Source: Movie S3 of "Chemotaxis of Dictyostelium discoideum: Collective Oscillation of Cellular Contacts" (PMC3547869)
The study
The authors starve Dictyostelium amebas in buffer, which makes them signal to each other with cAMP and chemotax. They record small groups of cells by electrical impedance on gold electrodes, bright field, TIRF microscopy and a quartz crystal microbalance, and ask which changes in the cells lie behind the electrical signal.

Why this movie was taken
TIRF cannot be done through the gold electrodes, so bright field is used as a common reference between experiments. The cells (8,000 per mm2, starved for 5 h, on glass) are of a line with free GFP in the cytosol, but no fluorescence is shown here. It is a single panel computed from the bright field Movie S2: images one minute apart are subtracted, so bright pixels mark where the image changed and dark pixels where it did not. It represents 40 min in 118 frames, about 20 s per frame by calculation; the stated 6 fps is probably playback speed. No clock or scale bar.

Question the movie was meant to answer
How much does the bright field image of the starved cells change from minute to minute, and does that amount vary over time?

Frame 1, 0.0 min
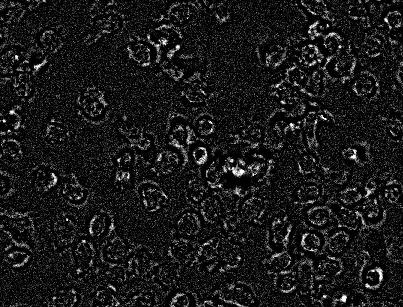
These are Dictyostelium amebas five hours into starvation, when growth has stopped and the cells are preparing to gather into a multicellular body. From other work, each cell at this stage carries cAMP receptors on its surface. A pulse of cAMP makes the cell synthesise and release more, relaying the signal, while actin polymerises at the cortex and myosin II contracts the rear. Receptor adaptation and extracellular phosphodiesterase then reset the cells, so pulses can recur every several minutes. The experiment asks whether shape change and movement across the population rise and fall over time, as they would if the cells shared such a rhythm.

At the start, the amebas are single or in small loose groups, with no aggregation streams. Most are modestly active: thin, broken rims show their edges shifting slightly over the minute, and speckle inside many suggests moving organelles or small changes in cell thickness. A few do more, notably a cluster near the centre and several cells with one strong crescent, probably a protruding or retracting edge, although rounding or a change in height could also alter bright-field contrast. The difference has no sign, so it cannot separate advance from retreat. One frame cannot show whether the cells are synchronised; this is the baseline.

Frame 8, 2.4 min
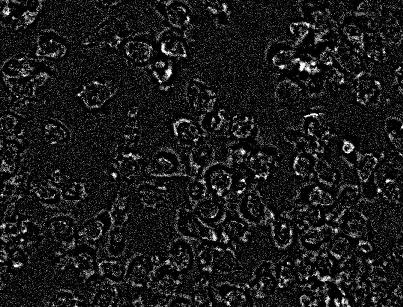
The amebas enter a shared bout of shape change on top of strong local activity. From about 1.4 min changed margins spread to many cells, most clearly in the lower half of the field, and by 2.1 min the changed area is about a fifth larger than at the start. Each image compares cells with their state a minute later. Over this time the matching bright field movie shows rounded cells becoming irregular, and the contact-zone movie shows their footprint on the glass growing by about 40%. Many cells therefore spread together, probably by actin-driven protrusion. A cAMP pulse could trigger this, but one rise cannot show a rhythm.

The central cluster changed strongly for well over a minute, then quietened by about 1.7 min. Its most refractile cells stay stacked, so this is probably a pause in climbing and pulling rather than dispersal; stacked, rounded cells also bend light more, so the same movement there gives a larger signal. Touching cells in the upper right group became more active, strongly so by 2.4 min, and a small upper-central group stayed active as its members shifted. An isolated ameba at upper left alters its outline with little net travel.

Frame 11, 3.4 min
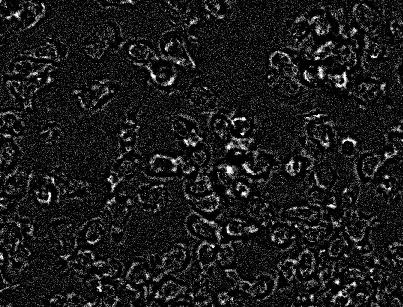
The amebas are in the high phase of the shared bout: the changed area has stayed near its new level since about 2.1 min, and many outlines are irregular or broken, as in cells that have spread and are now protruding and crawling. The strongest change is still where cells touch. The central cluster, quiet at about 1.7 min, became active again from 2.7 min and at 3.4 min has strong patches at several contacts. Its cells are probably crawling and jostling, now alongside their neighbours. In the upper right group, one compact active patch persisted to 3.1 min, then gave way to crescents on separate margins, as if crowded cells were shifting or spreading apart.

More cells in the middle of the field show firm, nearly continuous rims, suggesting that whole outlines are being displaced or cell height is changing. The isolated upper-left ameba still reshapes almost in place, probably by balanced actin protrusion and myosin-driven retraction. Quiet cells remain beside active ones, so the bout is shared by many cells but not all.

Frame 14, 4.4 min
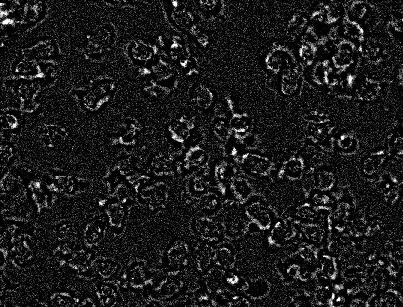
The amebas are still in the shared bout, with many irregular, partly broken outlines typical of protruding and crawling cells; the total change has eased only slightly by 4.4 min. Contact-linked activity in the central cluster is fading: it was strong at 3.8 min, shrank to one compact spot at 4.1 min, and by 4.4 min mostly separate, moderately active outlines remain. The upper right group follows similarly, its dense patches giving way to distinct rounded rims, so these cells have probably slid apart or spread.

One ameba at the top of the central cluster puts out a thin, straight process, visible as change from 3.8 min onward. The bright field images show no process there at the start of these comparisons and one at the end, so it is extending, and the absence of a matching contact-zone signal suggests that it is off the glass.

Two cells to the right of this cluster show near-concentric rings, one from 3.8 to 4.1 min and the other at 4.4 min, after one-sided crescents. Change all around the margin suggests rounding or respreading rather than travel. They are out of step with each other and with their mostly irregular neighbours, so this is probably individual behaviour.

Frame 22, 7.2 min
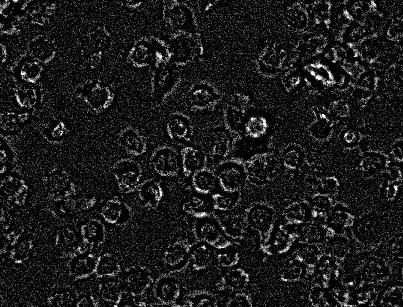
The amebas pass through a quiet phase and then start a second shared bout. After strong change to about 4.8 min, including at contacts in the central cluster, the total falls by about a fifth to a low at 6.2 min. The smooth, closed rims seen from 5.8 min belong to cells that have rounded and are changing little. Change then climbs steeply between 6.8 and 7.2 min, and closed, often double rims strengthen across the centre and lower field. Each image compares cells with a minute later, and the bright field and contact-zone movies show round cells flattening and enlarging their footprint in that minute. The double rims therefore mark mainly spreading, probably actin-driven, rather than rounding. The rise comes 5.6 min after the first, within the 5 to 10 min known for cAMP waves (PMC4938087), although cAMP is not measured here.

Two cells change more abruptly. Between 6.8 and 7.2 min, one beside the central cluster gives a compact, intense ring, as it rounds up and perhaps partly lifts off the glass. An upper-right group member gains a strong double outline, suggesting displacement or rounding.

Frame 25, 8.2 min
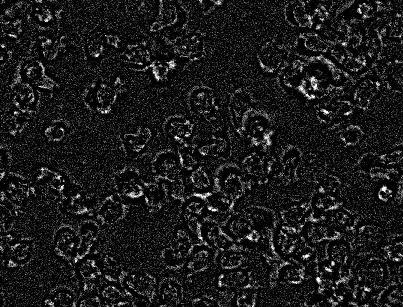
The amebas are at the height of the second bout, not leaving it: total change peaks at 7.5 min and is still high at 8.2 min. What changes is its form. Smooth, closed rims at 7.5 min give way to broken, one-sided outlines by 8.2 min across the centre and lower field, as rounded cells that have spread begin to protrude on particular sides and crawl. The matching bright field movie shows near-circular outlines becoming scarcer at this time. In other work a cAMP stimulus gives a brief first actin response, followed by a second that goes with pseudopod extension (PMC3795335); that would fit this spreading, but nothing here reports actin or cAMP.

The abruptly changed cell beside the central cluster loses its compact ring by 7.9 min and shows a broader, uneven outline at 8.2 min, as it respreads. The upper-right cell rounds up at 7.5 min, then gives way to irregular patches and a wider arc among its neighbours. Strong crescents on two touching cells left of centre at 7.9 min are fading, so local contact activity also varies within the bout.

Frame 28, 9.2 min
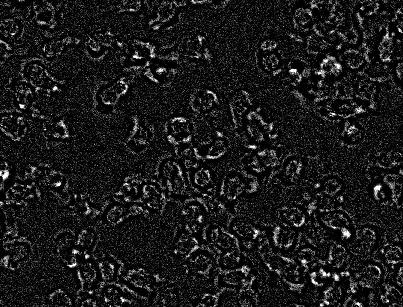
The amebas are in the crawling part of the second bout: change remains high to 9.2 min, but cells now move edges one side at a time, as expected after spreading when they polarise. Some double rims persist in the centre at 8.5 min, while by 8.9 to 9.2 min one-sided crescents and straight edges are more common. Actin is probably pushing locally while myosin II retracts elsewhere. An ameba at upper left of centre lengthens and shifts away from a fading arc, consistent with net travel. Spreading followed by crawling fits a response to cAMP, but an internally timed motility cycle could look similar.

In the upper right group, the wide arc breaks up by 8.5 min into smaller active patches, leaving one compact, active cell at 9.2 min, so crowded members are probably still sliding past one another. A lone ameba just below goes from an even ring to change concentrated on its side facing the group. It may be protruding toward these neighbours, though retraction there cannot be excluded.

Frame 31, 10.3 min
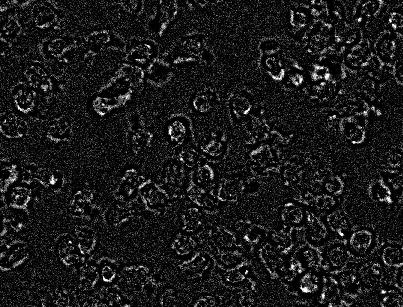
The amebas are coming out of the second bout: change falls from about 9.6 min, although many cells are still crawling and adjusting contacts one by one. At upper left of centre, the compact ameba becomes part of a long, two-lobed outline from 9.9 min. This is two cells rather than one stretched cell. In the bright field images the elongated ameba keeps its length while a second, thin ameba spreads between its tip and the neighbours, and the contact-zone movie shows that second footprint appearing and enlarging.

The lone ameba below the upper right group gives a larger outline by 10.3 min, with a crescent on its far side. It makes little net progress toward the group; it puts out a short process toward a neighbour, whose own change lies beside it. The compact cell within the group stays active throughout, so local rearrangement persists there.

Several scattered cells show rounded, closed rims at 10.3 min while many others are faint or broken. With total change falling, these are more likely cells rounding and settling than the start of another bout.

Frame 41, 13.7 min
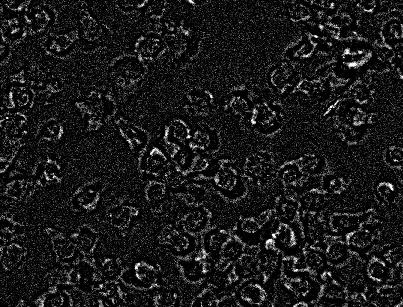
The amebas finish quietening and then go through the rise of a third shared bout, as strong as the first two. Change is lowest at about 12.3 min, when bright field shows mostly rounded cells. It then climbs by more than a third by 13.3 min; closed and double rims strengthen from 12.6 min as rounded cells spread, and by 13.7 min broken, one-sided edges are again common, as crawling begins. The rise comes 5.9 min after the previous one, so recurrent cAMP pulses become a better explanation, though still an indirect one. The central cells also lie closer together by 13.7 min, perhaps through chemotaxis or simply chance contact.

The two touching amebas at upper left have separate outlines by 12.0 min.

The upper right group keeps rearranging through the quiet phase, with a compact, probably rounded cell at 13.0 min, so the crowded cells there follow the shared timing less closely. The slender streak beside the ameba below is a stiff rod in the bright field images and gives no contact-zone signal of its own, so it is probably an inert fibre rather than a cell process.

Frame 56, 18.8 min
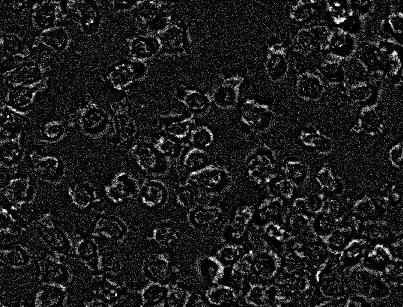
The amebas crawl through the third bout, settle, and begin a fourth. Change stays high to about 15.0 min, with broken or irregular outlines, as in cells making local protrusions. It then declines to a low at 17.8 to 18.1 min. The smooth, closed rims common at 16.4 to 17.8 min are therefore a sign of the quiet phase: bright field shows cells rounding up while little else changes. From 18.5 min change rises sharply, and by 18.8 min stronger rims and one-sided arcs show rounded cells spreading again, 5.7 min after the previous rise. The inert fibre on the glass at upper right gives almost no signal as the cells become active, which argues against a focus or stage shift as the cause.

The central cells separate from about 16.4 min, so their earlier closeness was probably passing contact rather than lasting chemotactic gathering. In the crowded lower field, compact active cells at 14.4 to 15.4 min give way to broader outlines. Another compact cell there enlarges from 17.1 to 18.8 min into a wide crescent, probably respreading. Near the top, left of centre, three amebas lie in a short file, but no stream has formed.

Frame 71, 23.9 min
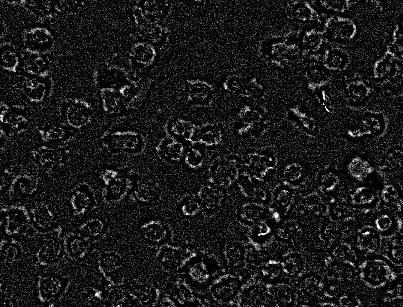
The amebas spread and crawl through the fourth bout, then fall quiet. Change is high from 19.1 to about 21 min, when outlines are elongated, angular or broken, as when cells polarise with actin pushing the front and myosin II pulling in the rear. Cells move roughly twice as far per minute as in the quiet phase before. Activity then drops to a low at 22.6 to 23.6 min. The closed, rounded rims visible in several places at 23.2 to 23.9 min are mostly faint and belong to cells that have rounded up again; a slight rise at 23.9 min could be the first sign of another bout. Spreading, crawling and rounding thus keep the same order in each cycle, which strengthens the case for shared pulses without identifying the signal.

In the crowded lower right, strong contact patches last until about 22.2 min, then mostly give way to separate outlines, as if jostling cells settle. At its upper edge one cell changes across its whole area from 23.2 min, probably rounding or climbing. The file near the top loosens rather than growing into a stream, while four central cells touch by 23.9 min, a contact that may be transient.

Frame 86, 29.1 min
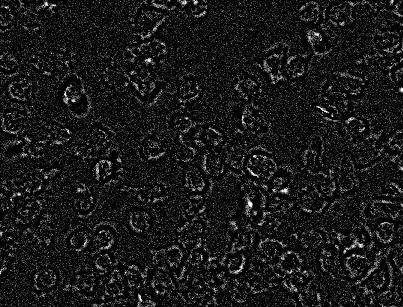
The amebas go through a fifth bout, crawl vigorously, then reach the quietest phase so far. Change rises from about 24.2 min, 5.6 min after the previous rise, and strong closed rims are widespread at 24.6 min as rounded cells flatten and enlarge their contact with the glass. By 25.6 to 26.7 min many cells are elongated or angular with one-sided edges, as actin probably pushes the front and myosin II retracts the rear. By 28.7 to 29.1 min most outlines are faint: the changed area is little more than half its peak. Some weak, rounded rims at lower left fit cells that have rounded and settled.

The four touching central cells rearrange by 24.6 min. Elongated cells there briefly lie end to end, then loosen into separate outlines, so no stable stream forms. Jostling to their lower right persists even in the quiet phase, with one compact contact patch still strong at 29.1 min.

The inert fibre at upper right stays stiff while changing orientation, probably pushed by cells that touch it.

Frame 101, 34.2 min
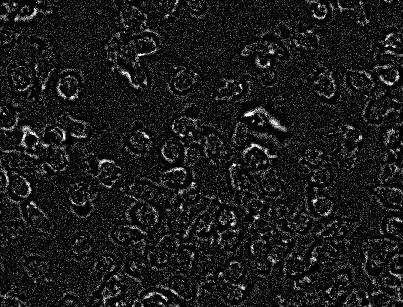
The amebas go through a sixth bout, repeating the order of the fifth. Change rises from 29.7 to 30.8 min, 6.0 min after the previous rise, as stronger closed rims spread across the field and rounded cells flatten onto the glass. By 31.5 to 32.5 min many cells are elongated or angular and the crowded lower field is very active, as if polarised cells pushed past one another. By 34.2 min most cells there change little. The interval remains close to six minutes, which further favours shared cAMP pulses, though cAMP is not measured.

One ameba right of centre is round at 30.1 min, becomes intensely active by 31.5 min, then changes into a long, bent shape by 33.5 to 34.2 min. It probably loosened from the glass and tipped or respread. Central cells touch and separate again, and a loose file toward the upper right breaks up, so no lasting stream forms.

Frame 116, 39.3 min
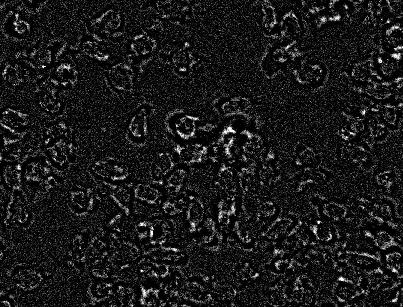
The amebas go through a seventh bout, the most abrupt yet. Most outlines are faint from 34.5 to 35.9 min, when bright field shows mainly rounded cells. Change then rises by about half between 35.9 and 36.6 min, 6.1 min after the previous rise. Strong margins, some closed and rounded, appear in many places as cells spread, and by 37.6 to 38.3 min the crowded lower field is full of elongated, angular cells, before easing at 39.3 min. Cells also move in a partly shared direction during this bout, more than in earlier ones, as in chemotaxis toward a passing signal, although neither cAMP nor its source is seen.

The bent ameba right of centre is compact and intense again by 35.9 min, so any respreading was brief. It then meets the central cells and is hard to tell apart from them by 37.6 min, where strong contact patches persist.

Several slender cells below lie roughly end to end at 37.6 min, some pointing toward the central group, as polarised cells following one another might. The lines soon loosen, and no stable stream has formed by 39.3 min.

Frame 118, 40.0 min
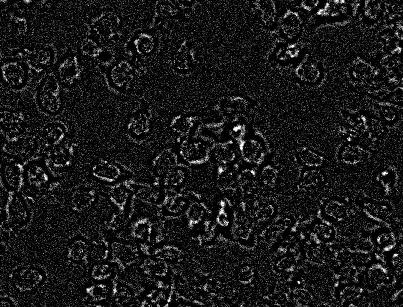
The amebas end the movie entering another quiet phase: total change falls from its high to a low level by 39.7 to 40.0 min. The rounded, closed rims at upper left, in the centre and at right by 40.0 min are probably cells rounding up as they stop crawling, as in earlier quiet phases, rather than an early new bout.

The central cells are becoming distinguishable again. The compact cell on their left loses its intense ring, and the angular cell below it gives way to a broad rounded outline, probably by relaxing and rounding. Strong change persists at one contact on their right, where cells are probably still pulling past each other. Farther below, a small, intensely active body ends with a strand above it, perhaps a withdrawing tail.

Over 40 min, minute-to-minute change rose and fell seven times, with 5.6 to 6.1 min between rises, and no lasting stream formed. Such regular, shared timing fits cAMP pacing but does not show it.

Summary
Starved Dictyostelium amebas can relay cAMP to one another. In other work, waves recur every 5 to 10 min and cells change shape in time with them (PMC4938087); a cAMP stimulus gives a brief first actin response, then a second that goes with pseudopod extension (PMC3795335).

Here the amebas went through seven shared bouts of shape change, rising at about 1.4, 7.0, 12.9, 18.6, 24.2, 30.2 and 36.3 min. Each followed the same order. During the quiet phase (lows near 6.2, 12.3, 18, 23.2, 29 and 35.5 min) cells were mostly rounded, with faint rims. Change then rose within about a minute, with strong closed or double rims, as rounded cells spread. For roughly three minutes they were irregular or elongated and crawled, then slowed and rounded again. The matching contact-zone movie shows the cells' footprint growing by about 40 to 50% in each bout. Contacts kept forming and loosening, the crowded upper right group followed the rhythm least clearly, and short files broke up, so no stable stream formed by 40 min.

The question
Yes: nearly every ameba changes somewhat each minute, and the amount varies strongly and regularly over time. The changed fraction of the field is 15 to 16% in the bouts. It falls to about 12% in the first quiet phase and 9 to 10% in the later ones, so the contrast grows mainly because quiet phases become quieter. Rises are 5.6 to 6.1 min apart, averaging 5.8 min, and most parts of the field are in step to within about 20 s.

The exact percentages depend on the threshold chosen. The unsigned difference mixes movement, spreading, rounding and height change. A focus shift is an unlikely cause, because a fibre on the glass stayed unchanged as the fourth bout began and the contact-zone signal rose in the same bouts. The movie thus shows a population rhythm in shape change and crawling; it does not identify cAMP as its cause.

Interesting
1. Cells at contacts could change strongly outside the shared bouts, as in the central cluster at 0 min and one patch at 29.1 min. Contact may drive local crawling independently of pulses. I am moderately sure of the pattern, less of the cause, because overlapping cells also refract more. Track contacts at several densities, with and without adhesion mutants.

2. Single amebas became compact, intense rings, as beside the central cluster at 7.2 min, and that one then broadened by 8.2 min. They may partly detach, or be preparing to divide. The shape change is clear; the cause is uncertain. Image adhesion by TIRF or interference reflection, with a nuclear marker.

3. The cells kept a shared rhythm of nearly six minutes, yet formed no stable stream. Signalling may pace shape before it organises migration: in other work, cells gathered at an artificially pulsed centre only when the period was below about 4.5 min (PMC10027319). I am confident of the rhythm, but not of this explanation. Combine a cAMP reporter with tracking, compare cells lacking adenylyl cyclase A, and record for longer to see whether streams appear as the period shortens.

